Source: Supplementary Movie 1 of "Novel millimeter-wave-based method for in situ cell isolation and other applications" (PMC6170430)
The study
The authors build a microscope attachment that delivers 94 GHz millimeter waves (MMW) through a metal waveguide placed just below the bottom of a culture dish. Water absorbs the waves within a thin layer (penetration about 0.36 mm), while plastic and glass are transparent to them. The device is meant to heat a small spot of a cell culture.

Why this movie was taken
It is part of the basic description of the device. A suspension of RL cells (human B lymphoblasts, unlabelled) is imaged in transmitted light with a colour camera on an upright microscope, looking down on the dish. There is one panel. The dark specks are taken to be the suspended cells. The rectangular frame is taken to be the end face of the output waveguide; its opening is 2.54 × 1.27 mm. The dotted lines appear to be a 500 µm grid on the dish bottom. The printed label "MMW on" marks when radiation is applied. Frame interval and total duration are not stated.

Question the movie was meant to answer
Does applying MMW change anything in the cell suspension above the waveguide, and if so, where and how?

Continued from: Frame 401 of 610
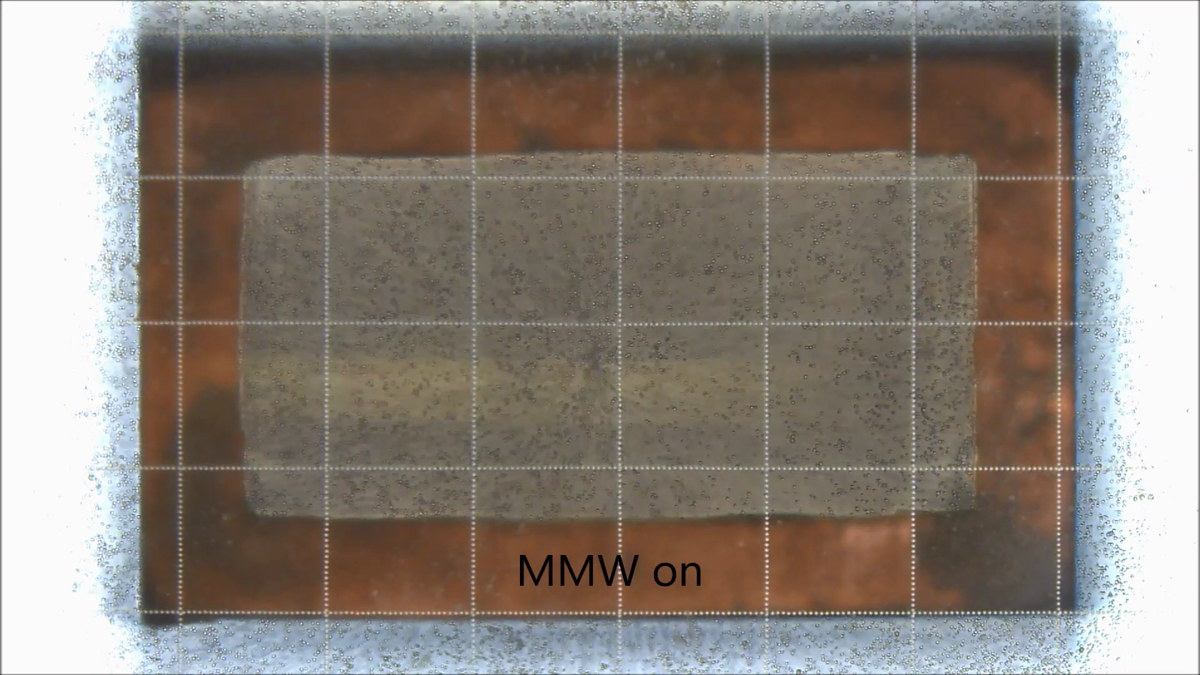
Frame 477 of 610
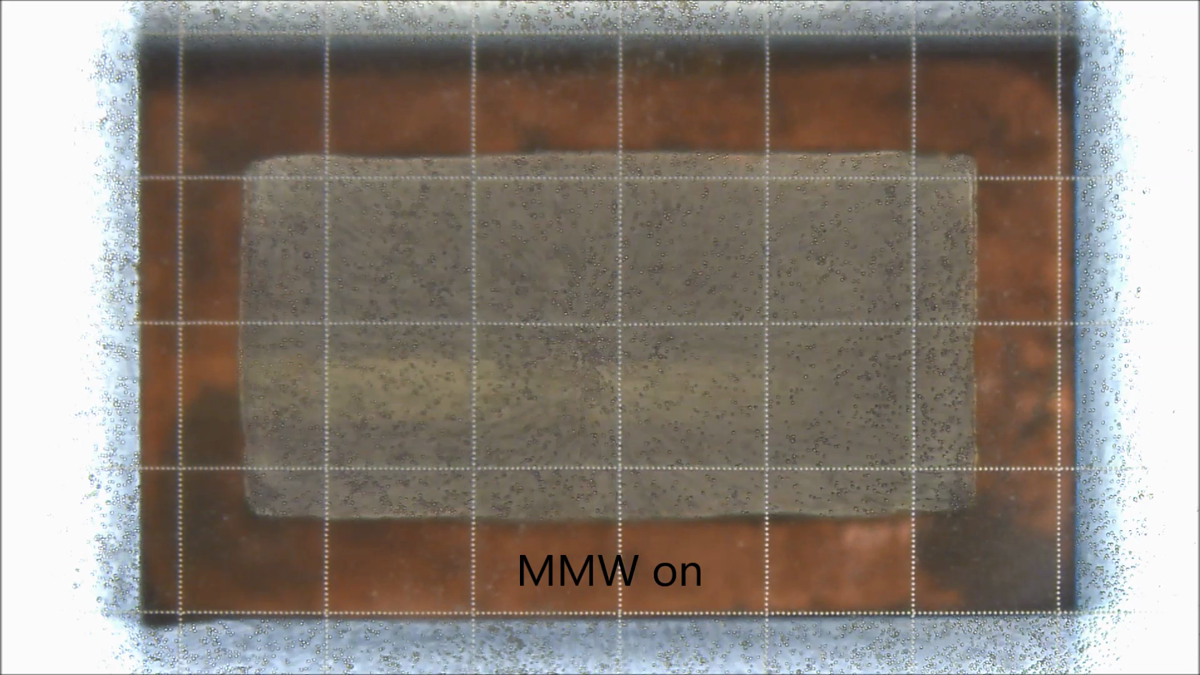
The convection cell keeps running under continued irradiation, with no sign of the lymphoblasts being trapped at its centre. The dark knot at the meeting point is recognisable through most of the interval but looser and fainter by the end, so its distinctness does not mark steady accumulation. That is what turnover predicts: the knot marks cells in transit, and its density depends on how many arrive and how fast they probably rise out of focus. A local shortage is a weaker explanation, because the sparse bright-centred cells beside the knot are about as numerous at the end as at the start. Late on, a diffuse dark patch, probably a loose cloud of cells, enters near one corner of the opening, showing that supply is uneven.

Toward one short wall, many sharp, round cells hold their places while others creep inward between them. The fluid there is therefore moving, and the fixed cells probably adhere or sit in the slowest layer. No swelling or bursting is visible.

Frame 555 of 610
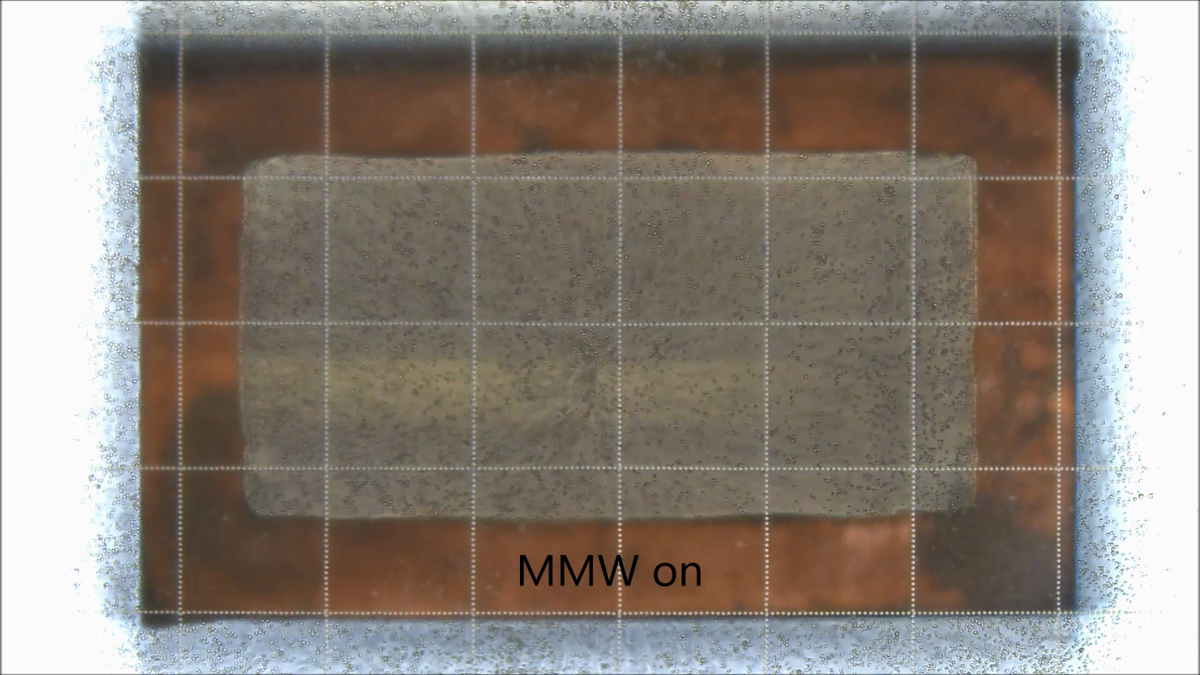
The convection cell now shows both of its limbs. A dark, diffuse patch, probably a loose cloud of out-of-focus lymphoblasts, sweeps in from near one corner of the opening, covering about 0.9 mm in some 30 frames and speeding up from roughly 20 to 35 µm per frame. It tightens and darkens to within about 0.15 mm of the meeting point, then appears to turn and run back out toward the nearer long wall, about 0.4 mm in ten frames, before it is lost there. Inflow, a turn at the centre and outflow are what a warm rising column with a return flow above it would produce, as focal changes showed for beads in another heated fluid (PMC7644619). Here the patch's height is not measured, and two separate clouds cannot be wholly excluded.

The patch travels more than ten times faster than the cells still creeping inward near the dish. The knot darkens again before the patch arrives, gathers sharp, bright-centred cells as well as blurred ones, and lies elongated along the short axis without building a broad pile. Farther out, many sharp, round cells stay put, with no visible lysis.

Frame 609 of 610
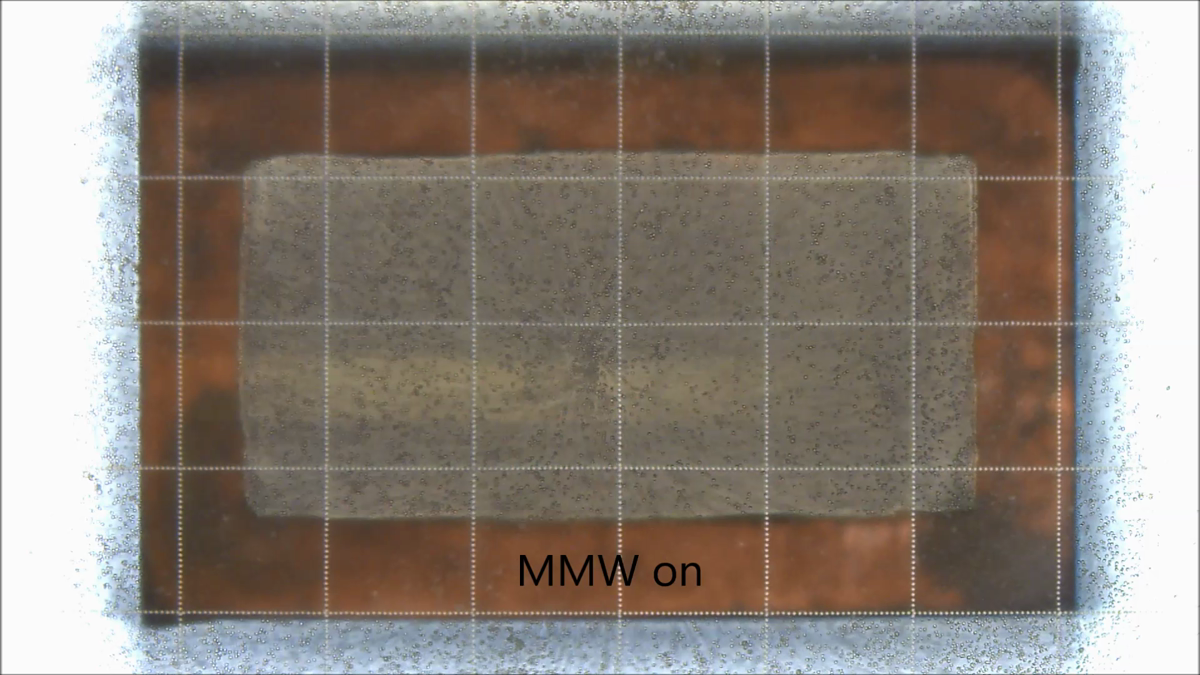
The convection cell runs to the end of the record, and the knot of lymphoblasts still marks where the flow converges near the centre of the opening. Slow cells keep creeping inward, both over the opening and over the dish beyond the waveguide. The knot loosens, tightens and loosens again without moving away or spreading, as expected if its density follows an uneven supply of cells. Sharp, bright-centred cells remain resolved within it, so it is not only out-of-focus cells in transit. Some bottom cells probably reach it and linger before being lifted, although the ascent itself remains unseen.

Toward one short wall, many round cells still keep their places while others move, and none visibly bursts. MMW therefore replaced a uniform drift with a sustained convergence centred on the opening, beginning soon after switch-on and best explained by heat-driven flow rather than by the cells' own behaviour. "MMW on" is still displayed at the end, so the movie cannot show whether the flow stops without power, and unlabelled cells cannot reveal heat stress or viability.

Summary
RL lymphoblasts grow unattached, so they report how their medium moves. From frame 1 to about frame 146, before irradiation, they cover the waveguide opening evenly. Softly focused cells drift together toward one corner, about 60 µm in 40 frames, inside and outside the opening alike, while many sharp cells stay put. "MMW on" appears at frame 147. The drift breaks up within about ten frames, and by frame 169 many loose cells have blurred into streaks or left focus, over the opening and the dish beyond it. From then to frame 609, slow cells creep inward from all sides to a point near the centre of the opening, marked by a small dark knot with fluctuating density. Between frames 477 and 525 a diffuse patch sweeps toward the knot, then appears to turn and run back out.

The likely mechanism is convection: water absorbs the waves near the dish bottom, warms and rises, and cooler medium flows in beneath it, carrying cells. The rise itself is not seen. Resolvable cells stay round with no visible lysis, so the response looks like passive transport. The frame interval is unstated, so speeds per second are unknown.

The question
Yes. Applying MMW replaces a slow uniform drift with flow that converges near the centre of the opening. Frames 1 to 145 show the unheated state; frame 169 shows thinning and streaks soon after switch-on; frames 247, 401 and 609 show the lasting convergence. The movie answers whether and where clearly, because the change follows the label, reverses the baseline movement on some sides, and centres on the opening. It answers how only partly: inward movement is measurable over most of the field and one patch suggests a return flow, so heat-driven convection fits best, but temperature and vertical flow are not measured. There is no off period, the only control is the time before the label, and cell viability cannot be judged.

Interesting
1. Some cells stay put while others stream, even a clump about 0.2 mm from the knot, and some hold still for a long time before moving. Stationary and drifting cells already differ before heating. Weak adhesion, slow fluid at the dish or differences in density could explain this. Focal stacks, a non-adhesive coating and a viability dye would separate these explanations.

2. The knot persists without growing into a broad pile although cells keep arriving, and one cloud came in and seemingly went out again, so cells probably pass through it, rise and return outward. I am fairly confident of turnover, but one patch is a single case, and height was not measured. Side-view imaging, or tracking sparse fluorescent cells, would test this. If cells circulate, their heat exposure would be intermittent, so position alone would not predict heat stress; a heat-shock reporter could show that.

3. Cells outside the waveguide also fade soon after switch-on and then creep inward beyond all four walls, about 1 mm or more from the meeting point. The circulation therefore reaches well past the heated opening and can recruit unheated cells, so a localised heat spot does not mean a localised flow. I am confident that this happens, less so of its outer limit, which lies beyond the field. Wider-field imaging with tracer beads, with power switched on and off, would find it.

